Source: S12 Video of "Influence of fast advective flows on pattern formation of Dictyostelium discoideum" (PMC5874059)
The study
The authors let starved Dictyostelium discoideum AX2-214 amoebae settle in a microfluidic channel (2 mm wide, 50 mm long, about 0.1 mm high) and pump buffer through it. The flow carries the secreted signal cAMP downstream while the cells stay attached to the substrate. They study how flow affects signalling patterns.

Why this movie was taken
The flow velocity is changed abruptly during one experiment. There is no flow at first; it is set to 1 mm/min at 3 h 46 min, 2 at 4 h 09 min, 3 at 4 h 24 min, 4 at 4 h 48 min, and back to 1 at 5 h 51 min. Flow runs left to right. Three rows show the same field: top, original dark-field images; middle, images three frames apart (1 min) subtracted and band-pass filtered, where brightness reflects cell shape changes (light: elongated cells, high cAMP; dark: round cells, low cAMP); bottom, local phase, coloured from −π to π. No fluorescent marker is used. One image every 20 s; the printed clock (h:min, time since starvation began) runs 3:29 to 6:15. Scale bar 2 mm.

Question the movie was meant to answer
How, if at all, does the signalling pattern of the cell layer respond to step changes in flow velocity?

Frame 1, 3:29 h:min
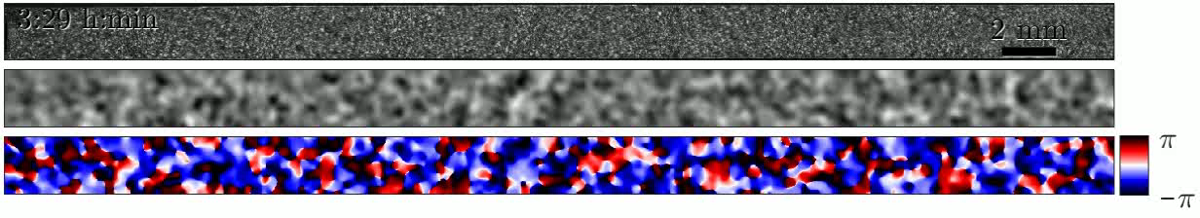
Starved Dictyostelium amoebae, attached as a layer to the channel floor, are preparing to talk to each other with cAMP. In this species, extracellular cAMP binds the receptor cAR1 and, through G proteins, activates the adenylyl cyclase ACA. The cell makes and secretes more cAMP, then adapts, while phosphodiesterase degrades the signal and lets the cell recover. Diffusion between neighbours turns this excitable relay into travelling waves, and stimulated cells elongate as they crawl up the gradient, which is why dark-field contrast can report signalling without a label. Flow adds a third transport route: it carries cAMP, and any secreted phosphodiesterase, downstream while the cells that respond stay put.

At 3:29, before any flow, the amoebae lie evenly over the channel, with no streams or mounds. Shape changes are not coordinated over long distances: the subtracted image is a mottle of patches mostly a millimetre or less across, and the phase map is a patchwork with no ordered bands, clear targets or spirals. Cells are probably still building up receptors and ACA, so relay is weak or only local. Since a phase is assigned even to random shape fluctuations, these patches alone don't prove that cells are oscillating.

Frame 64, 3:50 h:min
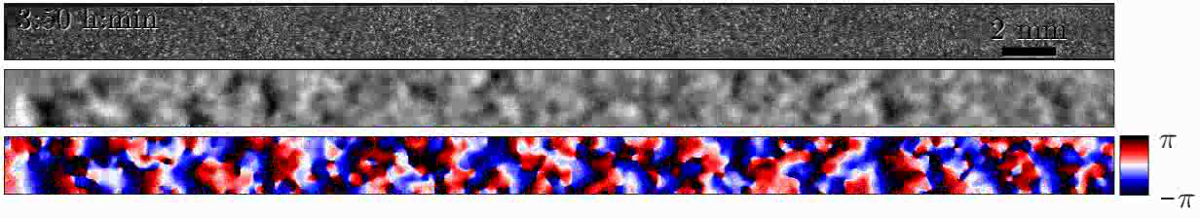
The amoebae already pulse locally before the flow, and within minutes of its start at 3:46 their signals begin to travel one way. Until then the layer is a fine, shifting mottle with no favoured direction. Yet within millimetre-sized patches, shape changes tend to recur about every 8 minutes, as if small groups of cells relay cAMP without recruiting their neighbours. Seventeen minutes hold only two such cycles, so this rhythm is tentative. From about 3:47, weak bands of rounding cells along much of the channel move downstream at roughly 0.5 mm/min. By 3:50 neighbouring cells share a phase over larger domains, most strongly in the first 2-3 mm, where elongating cells lie behind rounding ones.

The direction is probably set by flow carrying cAMP onto cells downstream. Because bands appear in many places almost at once, they are probably made from the local pulses already present, not sent from the upstream end. Maturing receptors and ACA could still explain the wider coarsening, since flow and development advance together here. Direct shear is less likely at this slow flow. The cell layer remains even, without aggregation.

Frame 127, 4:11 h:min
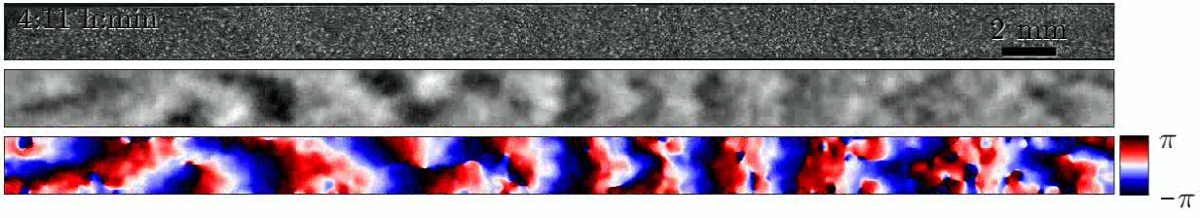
The amoebae are strengthening weak cAMP relay into waves ordered along the flow. The downstream-moving bands of 3:50 carry on: at 3:54-3:57 they are hard to pick out in any one frame, but groups of rounding cells keep advancing at about 0.5 mm/min. From about 4:00 they sharpen, most strongly in the upstream half, and by 4:09 they travel at up to about 1 mm/min. By 4:11, two minutes after flow rose to 2 mm/min, broader and stronger bands cross much of the channel, some curved or oblique. They lie roughly 2-3 mm apart mid-channel and wider upstream, while patchiness persists downstream.

The phases repeat in the same order downstream, as expected if flow biases the relay by sweeping cAMP onto excitable cells. At 1 mm/min the waves mostly lag the buffer, so cell-to-cell relay probably still limits their speed. Bands sharpen far beyond the roughly 4 mm that fluid has moved since the step, so cells probably respond locally to altered transport, not to a message from upstream. Ongoing maturation of relay probably contributes too: ordering began before this step. The cells remain evenly spread, so signalling precedes visible aggregation.

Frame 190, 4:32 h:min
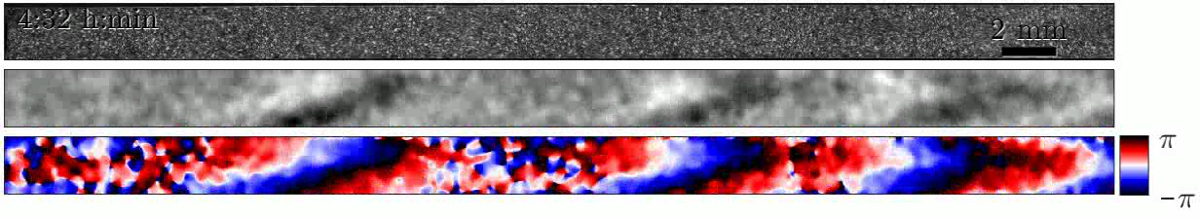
The amoebae now relay cAMP as one wave train running downstream, and the waves respond quickly to the flow. The crowded mid-channel bands of 4:11 mostly fade or merge by 4:17, while waves from upstream take over. By 4:22, at 2 mm/min, broad fronts about 7 mm apart cross nearly the whole layer at roughly 1.3-1.5 mm/min. After the 4:24 step to 3 mm/min, existing fronts speed up to about 2.4 mm/min within a minute or so, then 2.8. Since the cells stay evenly attached, flow is probably carrying cAMP faster onto excitable cells ahead.

Fronts already in the channel speed up together and stay about 7 mm apart, so cells near the downstream end round up every 2-3 minutes, four or so times in a row and strongly. In other work the relay response weakens when stimuli come less than 3 minutes apart [PMC4938087]; these shape responses still follow. New waves enter about every 5.5 minutes at the higher speed, opening the newest gap to about 14 mm by 4:32. The upstream source therefore probably sets the rhythm, not slow recovery downstream.

Rounding cells lead each front and elongating cells follow, perhaps the brief "cringe" known after cAMP stimulation. Fronts become longer and more oblique, with one side leading, perhaps through uneven initiation.

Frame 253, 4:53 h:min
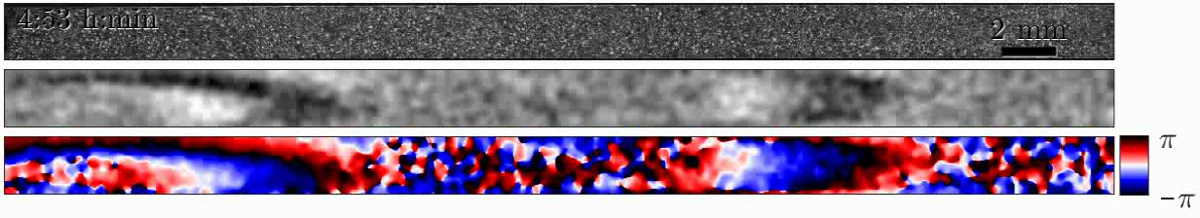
The amoebae upstream keep firing at nearly the same rhythm while flow sets how fast their cAMP waves travel. At 3 mm/min, waves advance at about 3 mm/min and new ones enter upstream roughly every 5.5-6 minutes. After the 4:48 step to 4, waves reach about 4 mm/min within a minute or two. Fronts already in the channel speed up together and stay about 17 mm apart, so cells far downstream meet the next wave after only about 4 minutes. The next wave to enter opens a wider gap, about 20 mm by 4:53. A source with its own rhythm, feeding a faster current, would stretch the wavelength this way. Adaptation probably doesn't set the interval, since downstream cells answered faster trains after 4:24.

Between waves, the cells fall back into uncoordinated shape fluctuations, so each passage looks like a discrete excitable pulse.

New waves often enter as tongues with arms trailing along the walls, one about 10 mm long at 4:53, and many are blunter by mid-channel. From about 4:35 the lagging side of new waves switches from one wall to the opposite one. Slower buffer near both walls should not do that, so the site of initiation probably shifted, with sideways relay recruiting the rest. The layer still shows no aggregation.

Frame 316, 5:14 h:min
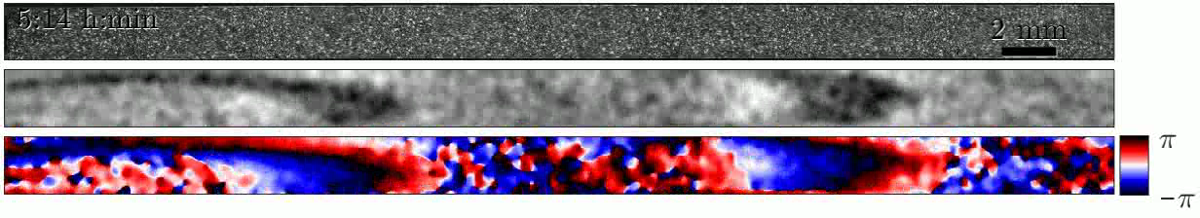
The amoebae have settled into a steady relay at 4 mm/min, with no further flow step in this interval. Successive pulses travel at about 3.5-4 mm/min, roughly the fluid speed. One passes mid-channel about every 5-5.5 minutes, slightly faster than at 3 mm/min. Spacing therefore no longer stretches: it holds near 20 mm, then eases to about 18 mm by 5:14. The upstream source may be quickening as cells mature, but so few waves can't separate that from source variability.

The long arms look like wave flanks spreading sideways. The wave entering at 5:04 trails an arm along one wall back to the upstream end of the view, which is mostly gone by 5:07 as its front moves downstream. In the upstream 10 mm, rounding sweeps from mid-channel to that wall at about 0.4-0.7 mm/min. That is close to the roughly 0.4 mm/min of waves in the study's no-flow movie, so cells near the wall are probably recruited by cAMP diffusing across the flow, a much slower relay. Slow buffer alone explains this poorly, since in a 0.1 mm high channel it should extend only about 0.1 mm from the side walls.

Between pulses the cells still fall out of step, and none have aggregated.

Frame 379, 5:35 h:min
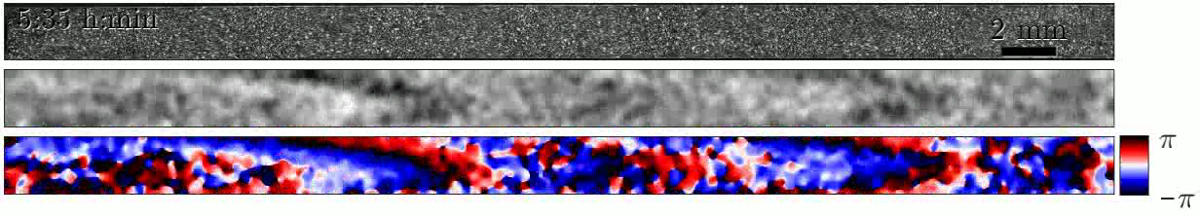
The amoebae keep their rhythm under steady 4 mm/min flow, but the collective response weakens at the end. Mid-upstream cells round up about every 5.2 minutes across five successive waves, spaced 16-18 mm apart. The pulses advance at about 3.2-3.8 mm/min, so they now lag somewhat behind the nominal flow, perhaps because each patch needs time to respond to the cAMP it receives.

The wave at 5:24 still recruits cells along one wall back to the upstream end of the view, as at 5:14. Around 5:32 waves far apart along the channel lose contrast within about two minutes, too quickly for the flow to carry a change from one to the next. The newly entered wave briefly shows an arm again at 5:34, but by 5:35 the arm is short and its phase domain broken. Poor initiation upstream alone therefore doesn't explain this. Fewer cells may be answering in step, or each may respond less, perhaps through developmental change or phosphodiesterase activity across the layer; cAMP dilution by a flow that has not changed is less likely. It could still be a temporary dip. The cells remain evenly spread.

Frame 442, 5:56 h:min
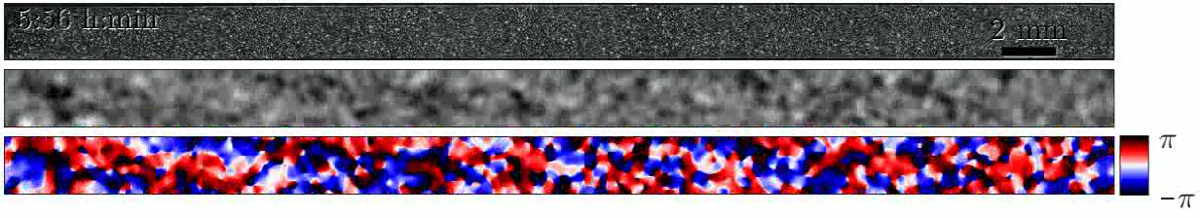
The amoebae recover their relay only in part at 4 mm/min, and their coordination is already fading when the flow that carries their cAMP is cut. By 5:38 rounding cells again form fronts, one trailing an arm along a wall to the upstream end of the view. Pulses still come every 5 minutes or so, some 18 mm apart, at about 3.5-3.8 mm/min. But cells share a phase over only about half the area they did before 5:30, and by 5:50, before the step at 5:51, the mid-channel front is breaking up. The source keeps time while fewer cells, or weaker ones, answer.

After the step to 1 mm/min the remaining front both slows and fragments. Its pieces move from mid-channel at about 3 mm/min to little over 1 mm/min by 5:57, and by 5:56 only small patches near the upstream end look coherent. Slower delivery of cAMP, with phosphodiesterase clearing it on the way, probably finished a relay that was already failing. In the study's no-flow movie waves also weaken from about 5:50, so developmental change may contribute. The layer stays evenly spread, so aggregation doesn't explain the loss. Whether relay can rebuild is still open.

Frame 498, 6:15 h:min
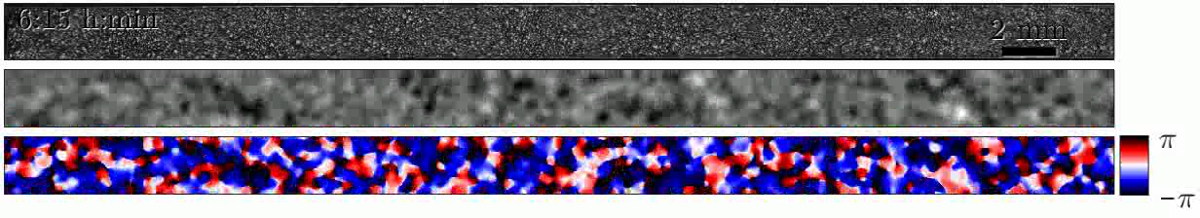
The amoebae do not rebuild a collective cAMP wave during the 24 minutes after flow dropped to 1 mm/min, but they have not fallen silent. From 5:59 to 6:15 the layer is a shifting mottle of patches mostly under a millimetre or so across, and no front crosses the channel. Yet within millimetre-sized patches the shape changes still tend to recur about every 5.3 minutes, close to the earlier wave rhythm. A few faint groups also shift downstream for some minutes at about 1-2 mm/min; these could be scraps of relay, or loose cells carried by the buffer.

So the cells probably still pulse, and what is missing is recruitment of neighbours. Weaker secretion, a higher threshold or faster cAMP breakdown could each uncouple them. Refractory cells left by the last pulse cannot explain a silence of more than four cycles. A coherent 5-minute rhythm carried at 1 mm/min would give bands about 5 mm apart, wide enough to detect.

Weak bands formed within minutes of this same flow starting at 3:46, so the response depends on history or developmental age as well as speed. With no aggregates visible, and no later speed-up to test the cells, whether they could still relay over long distances remains unknown.

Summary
Starved *Dictyostelium* amoebae relay cAMP: a cell that senses it makes and secretes more, adapts, then recovers as phosphodiesterase clears the signal. Here the cells stay attached while flow carries cAMP downstream, and their rounding and elongation report signalling indirectly. Before flow (from 3:29), shape changes were a mottle with a tentative local rhythm of about 8 minutes and no direction. Within minutes of flow starting at 1 mm/min (3:46), weak bands drifted downstream at about 0.5 mm/min, sharpening from 4:00. They strengthened at 2 mm/min (4:11), and by 4:22 broad fronts ran downstream. At 3 and 4 mm/min waves sped up again but kept entering about every 5-6 minutes, ending some 16-20 mm apart. Cells between pulses fell out of step. From about 5:32 the waves weakened and recovered only partly; they were breaking up by 5:50, just before flow fell to 1 mm/min at 5:51. The remaining front then slowed and fragmented, and the layer was mottled to 6:15, although patches still pulsed about every 5 minutes. No aggregates were visible at any time.

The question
The signalling pattern responds within minutes. The start of flow gives the waves a direction. Upward steps speed existing waves almost at once (about 1.3 to 2.8 mm/min after 4:24, then about 4 mm/min after 4:48), close to the flow velocity at 3-4 mm/min but slower than it at 1-2. Waves already in the channel keep their spacing, so downstream cells briefly meet them more often; the wavelength grows only as new waves enter at the old rhythm. This fits flow carrying the cAMP while an upstream source sets the period. After the downward step the front slows and no ordered waves return, but the waves were failing before it, so the movie can't show that slower flow destroyed them. It answers clearly how speed and spacing follow increases in flow. Flow rose as cells matured, and there is one downward step, one experiment and no direct cAMP measurement.

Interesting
1. After the 4:24 step, cells near the downstream end rounded up every 2-3 minutes for several waves, although relay responses are reported to weaken below 3-minute intervals [PMC4938087]. I am sure of the timing, less sure that cAMP secretion kept pace with shape. Test: image a cAMP FRET reporter downstream during a speed step, and pulse cAMP at 2-6 minute intervals.

2. Bands formed within minutes at 1 mm/min after 3:46, yet no ordered waves returned at that speed after 5:51, though patches kept pulsing. In the study's on-off movie, waves outlast the flow being stopped at 5:21, and in its no-flow movie they weaken from about 5:50. Age is therefore a likely cause, unproven. Test: hold sister channels at 4 mm/min past 5:51, step down at different ages, and raise flow again after 6:15.

3. Several waves trailed an arm along one wall (4:53, 5:04, 5:24), and the lagging wall switched at about 4:35. Rounding reached the wall at about 0.4-0.7 mm/min, near the no-flow wave speed, so cells there are probably recruited by sideways diffusion. Moderately sure; uneven cell density could contribute. Test: vary channel height, map flow with beads, and move the initiation site with a local cAMP pulse.

